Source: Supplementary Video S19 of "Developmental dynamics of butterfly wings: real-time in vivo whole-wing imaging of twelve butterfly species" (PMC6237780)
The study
The authors photograph whole wings of living pupae of 9 nymphalid, 2 lycaenid and 1 pierid butterfly species to document how wing tissue and colour patterns develop. In many animals the pupal forewing is lifted to expose the wing surfaces; in others the wing is viewed through the pupal cuticle.

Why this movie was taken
It shows the pierid Pieris rapae (one individual, n = 1) without the forewing-lift operation, so the dorsal forewing is seen through intact cuticle. It is an ordinary colour time-lapse with a digital SLR camera and close-up lenses; there are no stains, fluorescent markers or genetic changes, so colours are those of the animal itself. Single view: one whole pupa on a pale rectangle, probably the adhesive tape used to fix pupae. Photographs were taken every 1 min; playback is 29.97 frames per second. The exact pupal age at the start is uncertain. No clock or scale bar is visible in the supplied frames.

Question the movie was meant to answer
What visible changes occur in the dorsal forewing during pupal development, and when and where do its colours appear?

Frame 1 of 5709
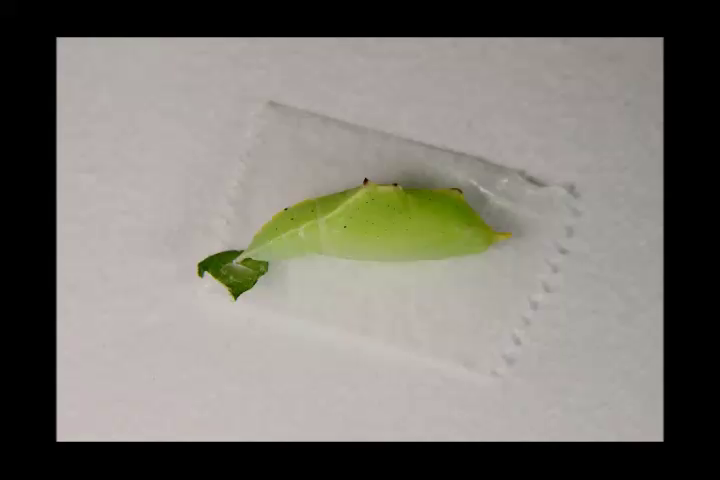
A living *Pieris rapae* pupa is remodelling a caterpillar body into a butterfly inside a thin, translucent cuticle. It lies on its side, with its pointed head end away from the leaf fragment that still holds its tail, the cremaster. The forewing lies against the flank under the wing case, reaching from the thorax back along the ventral side of the abdomen. Each wing is a folded sac with two epithelial sheets. From work in other butterflies, scale precursor cells in each sheet grow flattened extensions, deposit chitin and finally fill with pigment before dying. In pierids, leucopterin-type pterins in granules make the scales white, while melanin makes the dark tip and spots.

The movie asks when and where those colours appear, seen through intact cuticle over about four days if each frame is one photograph.

At present the dorsal forewing shows no adult pattern: the wing case is as evenly green as the body. That colour probably comes from bile pigment and carotenoids in haemolymph, cuticle and underlying tissue. The small dark dots and the dark-tipped ridge projections are probably melanised pupal cuticle, not wing spots. The wing is therefore before visible pigmentation, although scale growth could already be under way unseen.

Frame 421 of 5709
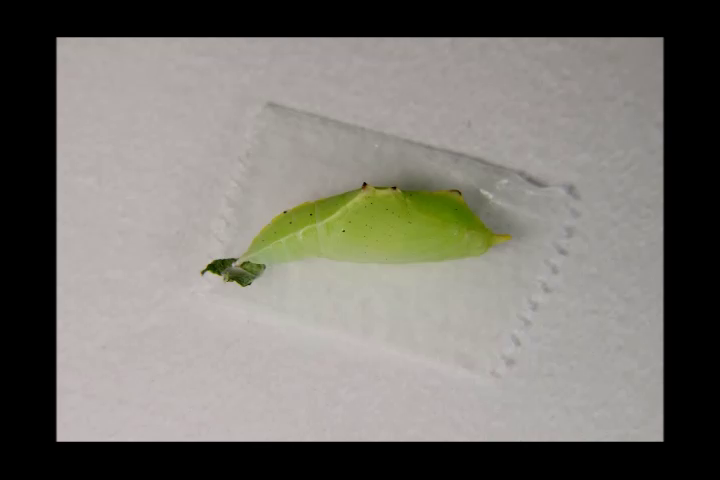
The wing shows no adult colour after about seven hours, at one photograph per frame. The wing case stays green, with no white veil and no dark tip or spots, so any scale growth or chitin deposition is still hidden beneath the cuticle. The small dark dots keep their places and size, as expected of melanin fixed in the pupal cuticle, which supports the earlier reading that they are not developing wing spots.

The clear change is in the detached leaf at the cremaster. Its cells are probably losing water and turgor, and the blade curls and shrinks mostly in the first three to four hours, then changes little. Beside it the pupa keeps its full outline. It has no way to drink, and in other insects a waxed cuticle and closable spiracles limit evaporation, which probably preserves the haemolymph volume that supports the developing wing.

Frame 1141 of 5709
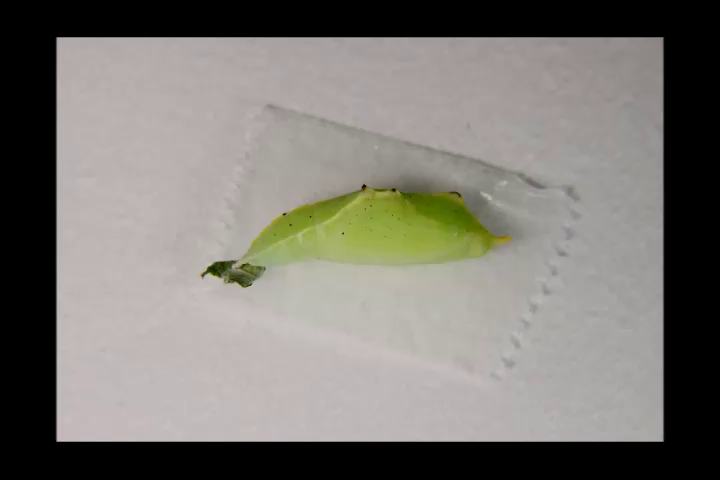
The forewing is beginning to separate optically from the body beneath it, the first sign of internal change in this pupa. Over these twelve hours, at one photograph per frame, the wing case turns a slightly paler green while the dorsal thorax, which has been deepening steadily since the first frames, darkens further. The boundary between them becomes clear mainly in the last four hours. A uniform exposure change would not easily produce opposite shifts in neighbouring regions.

One possibility is that growing scales and their new chitin make the wing sheets scatter more light and mask the green haemolymph. In the thorax, fat body and other tissues may be rearranging as flight muscle forms, exposing darker green fluid or tissue. Redistribution of haemolymph could also contribute, and the surface view cannot separate these.

Pigmentation has not visibly started, since the wing shows no white, dark tip or spots, and hardly any yellowing. The cuticular dots keep their places, and the pupa and the shrivelled leaf hold their outlines.

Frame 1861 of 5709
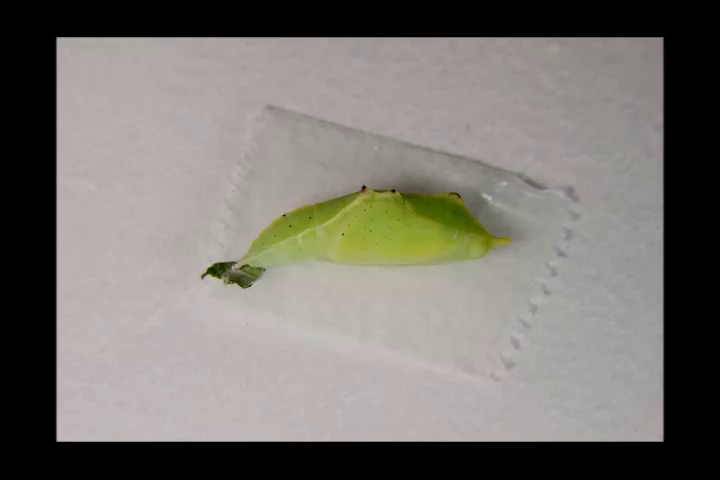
The forewing continues to become optically distinct from the body, now with a regional difference inside it. Over these twelve hours its ventral part, towards the leading edge, turns steadily yellower, while the part nearer the dorsal ridge stays greener. The outlines against the darker thorax and the pale strip at the outer margin sharpen too.

The ventral part reflects less blue light while its red and green hardly change. That fits a gain of yellow pigment in the light path better than thickening chitin, which would scatter all wavelengths, or loss of blue bile pigment, which should mainly raise red. The pigment could lie in the wing's scale cells, perhaps as pterin, or in yellow fat body or fluid that has shifted beneath the wing; the diffuse, sheet-like tint does not decide between them.

Adult patterning is still absent: the wing has no opaque white, dark tip or spots. The rounded head region, probably over the compound eye, also remains pale, so eye darkening is not visible either.

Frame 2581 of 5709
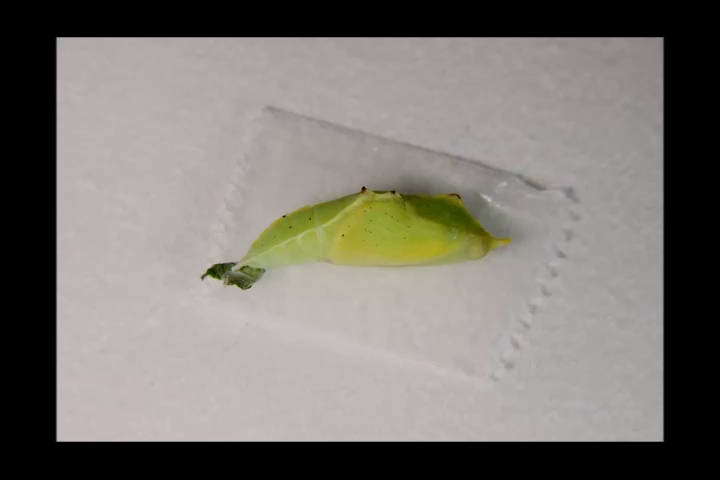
The forewing is now showing its own outline, as the yellow tint spreads beyond the ventral patch and begins to frame it. Over these twelve hours, at one photograph per frame, yellow extends along the outer margin and faintly toward the dorsal ridge, most clearly in the last four hours, while a greener centre persists. The strongest yellow lies ventrally, toward the head end.

Because the tint increasingly follows the wing's edge, with a paler strip outside it, a change in the wing itself becomes more likely than a shift of fat body alone. Underside pterin is a good candidate: in another *P. rapae* pupa of this study, with its forewing lifted, underside scales along the leading edge and tip turn yellow many hours before any melanin. The match is incomplete, because the rim here runs further than that patch, so the hindwing underside, less green in the tissue or yellow fat body may add to it.

The probable eye region turns from pale green to dull beige, perhaps the start of ommochrome pigmentation or simply loss of green behind the cuticle. Opaque white and melanin patterning remain absent from the wing.

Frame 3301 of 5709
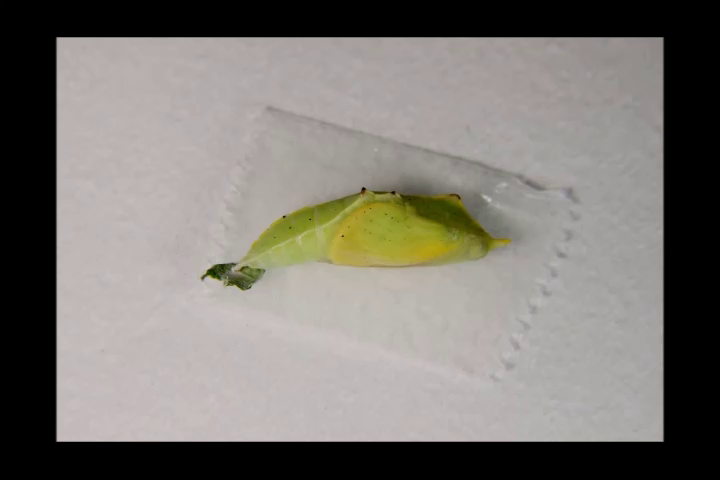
The forewing is losing green from its margins inward, though its centre is still the greenest part of the sheet. Over these twelve hours, at one photograph per frame, the change is gradual: a yellow rim strengthens along the outer margin and around toward the dorsal ridge, the ventral patch deepens, and the central wing becomes somewhat less green, while the thorax in front of it darkens.

The rim's continuity supports a change within the wing. In other butterflies, cell death outside a bordering lacuna trims the pupal wing to its adult shape, so the rim probably follows that adult edge and the pale strip lies beyond it. Yellow pigment in underside scales, with less green showing through the sheet, could explain the tint; the hindwing beneath may add to it.

The probable eye region darkens only a little further, which weakens my suggestion of ommochrome pigmentation. Opaque white and melanin patterns are still absent, so recognisable adult colouring has not yet appeared.

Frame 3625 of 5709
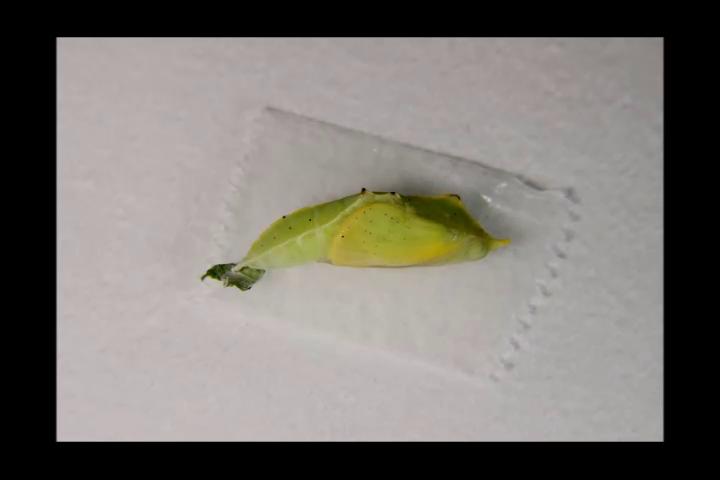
The forewing is changing little over these five and a half hours, at one photograph per frame, and has still not begun visible adult colouring. Its centre does not become paler, and the yellow rim and ventral patch keep the intensity they had reached, so the yellowing of the past day and a half has levelled off. The thorax darkens slightly more, which sharpens its boundary with the wing. The plateau suggests that whatever added the yellow is nearly complete, while later steps, such as opaque whitening and melanin synthesis, have yet to show.

The rounded eye region is slightly better outlined and keeps the duller green-beige it had already reached, without the lasting dark of strong ommochrome, as far as the cuticle lets us see. Without opaque white, a dark tip or spots, neither pterin whitening nor melanin deposition can yet be recognised; the future spots do not yet stand out from the wing around them.

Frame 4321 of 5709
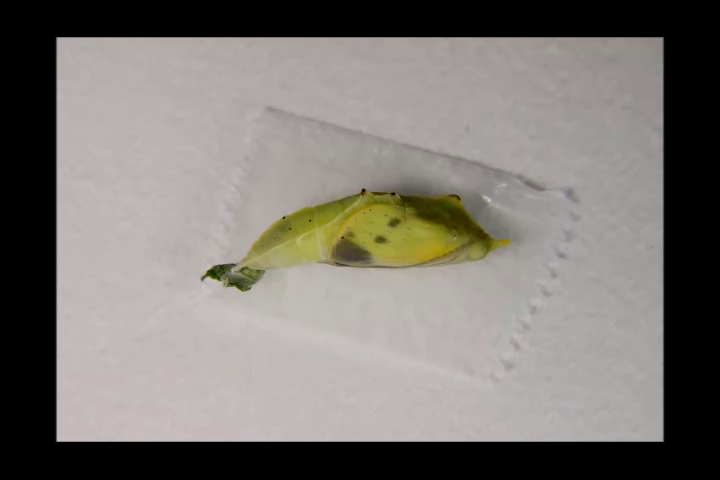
The forewing has begun visible melanin patterning: a dark tip and two separate spots now mark the wing about 11.6 hours on, at one photograph per frame. Faint greenish shadows mark the future tip and spots from about four to five hours in and deepen slowly, but strong darkening comes only in the last two hours. In other butterflies, melanic scales mature later than pale ones, so those shadows may be less opaque, late scales showing the green beneath, or the first melanin. Prepatterned scale cells then probably oxidise dopa and dopamine into melanin together, which would explain such abrupt darkening within fixed borders.

The ground between the marks keeps its lightness and only loses a little green, so the wing has not yet whitened, although it looks brighter beside the dark marks. The spots form apart from the small cuticular dots, confirming that those were not wing spots. Two dorsal spots would suggest a female, since the posterior one is often absent or much reduced in males (PMC3610209), unless one shows through from the underside. Grey appears on the abdominal flank about five to seven hours in, before the wing blackens, and later along the ventral appendages, so darkening is not confined to the wing.

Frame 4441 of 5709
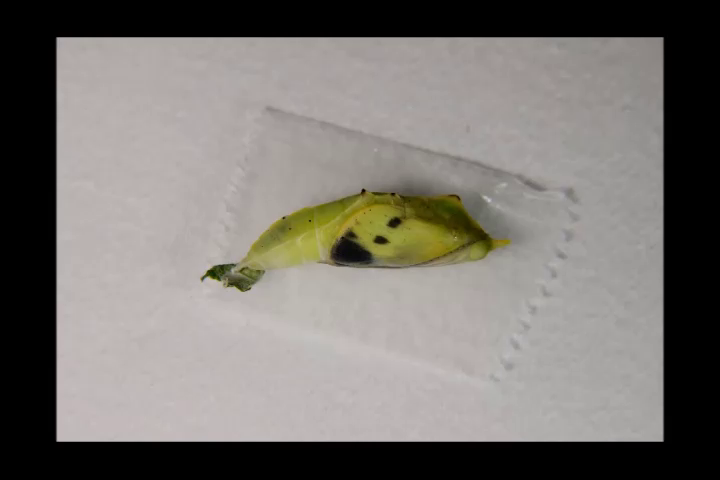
The melanic scales are filling in quickly within a pattern that was already set: over two hours, at one photograph per frame, the wing tip and both spots go from grey to nearly black. The tip leads, with most of its darkening in the first hour, while the spots deepen more steadily. A small patch beside the tip along the outer margin also darkens.

The main borders sharpen but hardly move, so more pigment is probably accumulating in already committed scales rather than spreading outward. In other work on *P. rapae*, the transcription factor Spalt prefigures these melanic areas; dopa- and dopamine-derived melanin probably follows that map here. The slowdown in the tip may mean its precursors are running low or simply that black is saturating optically.

The yellow leading-edge patch dulls and turns greyish, perhaps as dark scales mature there, though underlying tissue could contribute. The front of the thorax looks greener, possibly from shifting fluid or tissue. The eye region stays pale green.

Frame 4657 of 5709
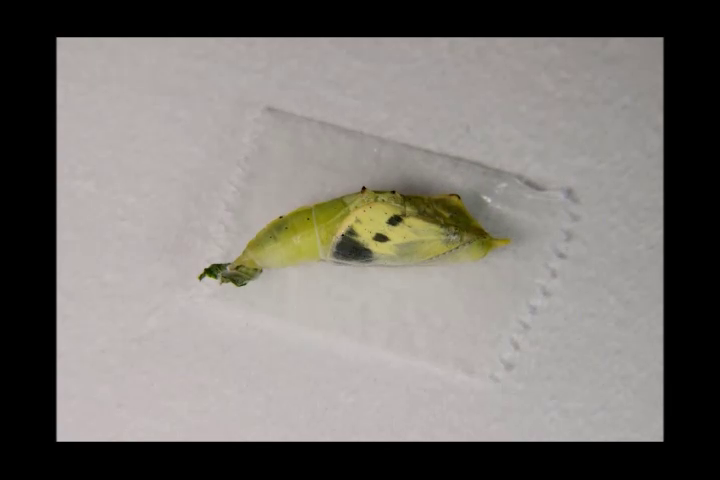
The wing ground whitens abruptly, in the same half hour that the old cuticle appears to separate from the finished butterfly. For about three hours, at one photograph per frame, the tip and spots stay nearly black inside fixed borders, the ground dims slightly, and a grey band deepens along the leading edge toward the wing base. Then, within the last 40 minutes or so, the ground jumps to pale cream, the grey band breaks into streaks and largely clears, and a frosted look spreads over the wing case and ventral appendages while the tip turns grey.

Melanin is stable, so the clearing band cannot have been mainly dark scales; more likely darkened appendages or body showed through scales that were still translucent. Moulting fluid is probably being resorbed and air entering beneath the cuticle and into the scales. White pierid scales owe their whiteness to light-scattering beads of leucopterin (PMC9164424), which should scatter far more in air than in fluid. In another pupa of this study with its wings exposed, the translucent hindwing also turns opaque white in about an hour, after the spots darken, so this is not just a cuticle effect. Frosting of the cuticle probably greys the tip.

The abdomen shifts slightly tailward at the end, perhaps by muscular movement, but the adult has not emerged.

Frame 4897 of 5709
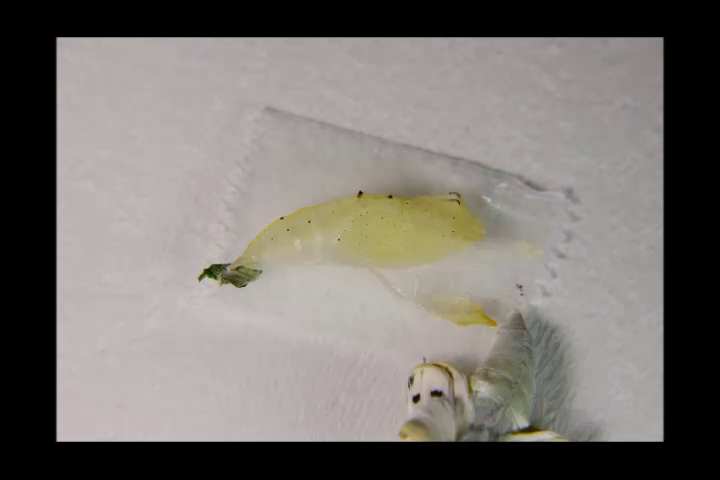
The adult has emerged, leaving an empty pupal cuticle still anchored by the cremaster. For nearly four hours, at one photograph per frame, the wing pattern holds steady while paleness spreads along the abdomen, supporting fluid withdrawal and separation from the old cuticle. Emergence then takes less than ten minutes: the pupal case is still closed shortly before, and the adult has already walked clear of it. The ventral head covering, with its yellow spike, hangs open. In other Lepidoptera, eclosion hormone and ecdysis-triggering hormone drive this behaviour, and muscle contractions plus swallowed air split the weakened cuticle.

The shell keeps the small dots and ridge projections, settling that they belong to the cuticle. It is yellow, whereas the exposed wing is nearly white with black spots, so the cuticle added much of the late yellow tint; the lost green belonged mainly to the animal inside. The visible wing still looks short and curled. Haemolymph pressure probably has yet to finish spreading it before bursicon-driven hardening fixes its shape.

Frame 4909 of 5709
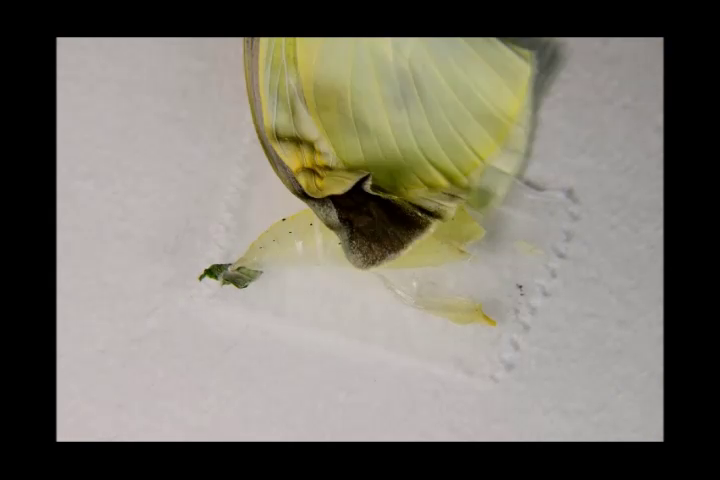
The adult is inflating its wings: within 12 minutes, at one photograph per frame, the short, curled wing has become a broad sheet, now hanging across the empty shell after the insect moved. The wing may be nearer the lens, which exaggerates its size, but the unfolding is real. The exposed hindwing underside is almost flat between its veins, while the forewing tip remains crumpled and doubled over, so expansion here reaches the tip last. In other Lepidoptera, abdominal contractions and swallowed air drive haemolymph into the veins and between the two sheets, flattening their pleated epithelium and soft cuticle rather than adding cells.

The folded tip probably turns its melanic dorsal surface outward beside a yellow underside. That yellow is probably pterin in underside scales, with haemolymph adding the green cast, so yellow undersides may have joined the yellow shell in tinting the wing before emergence. The wing is not visibly finished spreading, so hardening cannot yet be judged.

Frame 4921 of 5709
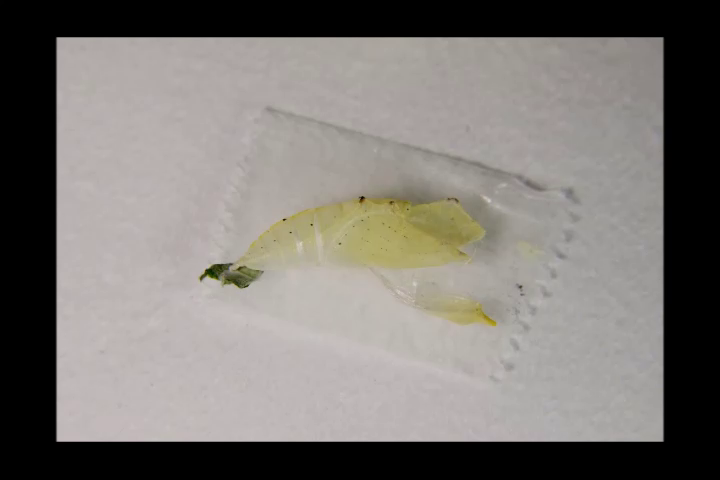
The adult has left the field within twelve minutes, carrying its unfinished wings with it, so this movie can no longer show the forewing tip flattening or the wing hardening. It probably walked, because the tip was still crumpled when last seen and soft wings cannot support flight. Newly emerged butterflies commonly climb to a perch where their wings can hang free while haemolymph pressure spreads them and the cuticle then tans.

The now unobstructed shell stays fixed at the cremaster, open at the front where the thoracic and ventral head coverings have parted. With no wing behind it, the wing case is still distinctly yellow, although here we look through both walls of the shell, so one layer would tint the wing less. Cuticle and wing therefore probably both contributed to the late tint. The shell also keeps a pale arc along the wing-case border, so the pale strip I placed beyond the adult wing edge may have been at least partly pupal cuticle rather than degenerating wing tissue.

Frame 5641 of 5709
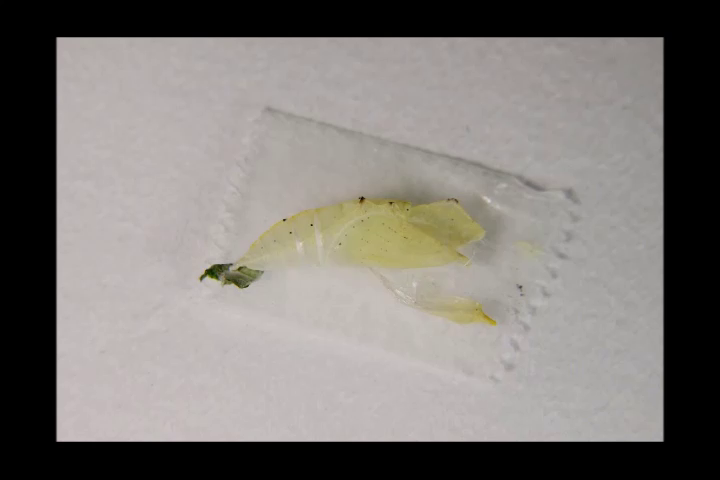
No living process is visible over these twelve hours, at one photograph per frame: the adult does not return, and the empty pupal cuticle stays anchored at the cremaster with its front coverings parted. It keeps its curved shape, yellow tint and small dark dots without living cells behind it. Sclerotised cuticle, chitin fibres in cross-linked protein, probably holds the form. The lasting tint supports a contribution from the cuticle to the yellow seen late through the wing case, while the dots' persistence fits melanin bound into it. Any small change in brightness or at the torn edges is too slight to read as drying.

For the movie's question, the useful record has therefore ended. Strong melanin darkening of the tip and spots began roughly eleven hours before emergence, after fainter shadows. The ground turned abruptly pale only about four and a half hours before emergence, though its final hue was veiled by the yellow cuticle and pterin may have been deposited earlier without showing. Final wing expansion and hardening were not recorded.

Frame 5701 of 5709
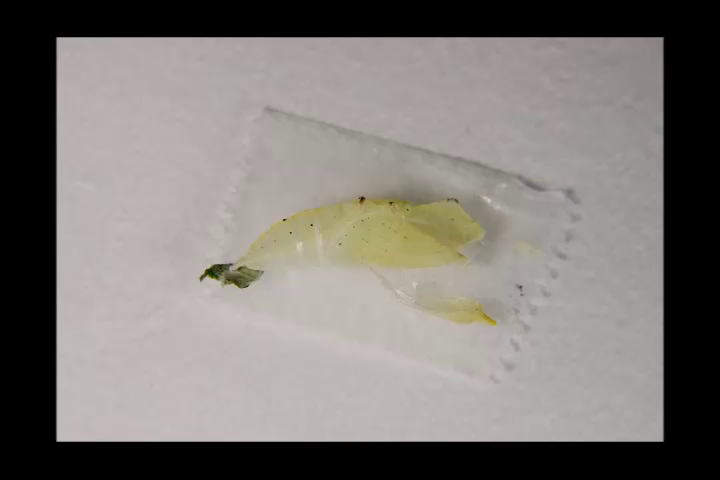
The empty pupal cuticle shows no further change in this last hour, at one photograph per frame. The front coverings stay parted, the cremaster still holds, and the yellow tint and dark dots persist; slight shifts in brightness also affect the surroundings, so they do not indicate drying or pigment loss. With no living epidermis left to maintain it, the shell's stability fits a cross-linked cuticle that had finished its work before emergence. The adult remains out of view.

A faint yellowish patch lies on the support just ahead of the opened head end, where it has been since emergence. It could be dried fluid left by the adult or a cuticle fragment. Meconium, the pupal waste that butterflies void after emergence, is less likely, because the stain left beside another emerging *P. rapae* in this study, probably meconium, is red-brown. The movie therefore ends with the colour sequence recorded in one animal, but with wing hardening unseen.

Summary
The pupa builds its wing as a folded, two-sheeted epithelium whose scale cells presumably mature and pigment before emergence. Times count from the first frame, at one photograph per minute.

The wing case is uniformly green at first. From about 15–19 h the wing becomes optically distinct from the thorax, which darkens steadily. It yellows ventrally by 31 h, gains a yellow outline by 43 h, and becomes less green, though still greenest at its centre, by 55–60 h. Yellow underside scales probably contribute, with less green in the tissue.

Faint shadows of the tip and two spots appear at about 64–66 h. Melanin darkens them strongly from about 70 h, and they are nearly black by 74 h. At about 77 h the ground brightens abruptly to cream and the cuticle turns frosted within about an hour, probably as moulting fluid is withdrawn and air enters. The adult emerges at about 81.5 h in under ten minutes, and its wings, probably driven by haemolymph pressure, are broad but still crumpled at the tip by 81.8 h. It has left by 82 h, and the empty shell remains until 95 h.

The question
The movie answers largely. Dark colour appears in the forewing tip and two separate spots, with a small patch beside the tip. Shadows come about 16–18 h before emergence and strong darkening about 11 h before (absent at frame 3625, present at 4321, nearly black at 4441). The borders hardly move. A grey band along the leading edge deepens from 4441 to about 4620 and then largely clears, so it was probably dark tissue showing through translucent scales.

White comes last: the ground dims slightly until about 4600 and then brightens sharply between about 4610 and 4700, some 4.5 h before emergence and 6 h after melanin darkening begins. Its true hue is veiled by the yellow cuticle, still tinted when empty (5701), and earlier pterin deposition would be hidden. Earlier yellowing (1141–3301) cannot be assigned to one pigment. This is one animal of uncertain age.

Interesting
1. The melanic pattern is faintly visible several hours before it darkens abruptly. Either late-maturing scales are less opaque there, or melanin synthesis starts slowly. I am confident of the sequence, less of the cause. Staged dissections could compare scale ultrastructure with tyrosine hydroxylase and dopa decarboxylase expression, and supplying dopa to isolated wings would test whether precursor is limiting.

2. The wing yellows regionally, ventrally first and then along its outline, a day or more before melanin. It does so mainly by reflecting less blue, which favours added yellow pigment over bile-pigment loss or scattering. In the same study's lifted-wing pupa (Video S18) the forewing underside yellows along the leading edge and tip before melanin, but the yellowing here starts earlier and runs further. I am sure of the change, less of its source. Reflectance spectra and pigment chromatography of separated cuticle, wing and haemolymph would distinguish these.

3. Whitening and frosting arrive together, after melanin. In Video S18 the exposed hindwing also turns opaque white in about an hour, after the spots darken, so the wing itself changes. Air replacing fluid around and inside scales packed with light-scattering leucopterin beads (PMC9164424) would explain it, with moderate confidence. Optical coherence tomography could detect the gap, wetting a freshly whitened wing with a matching liquid should make it translucent again, and 20-hydroxyecdysone injection, which delays late moulting events in other insects, should postpone both.

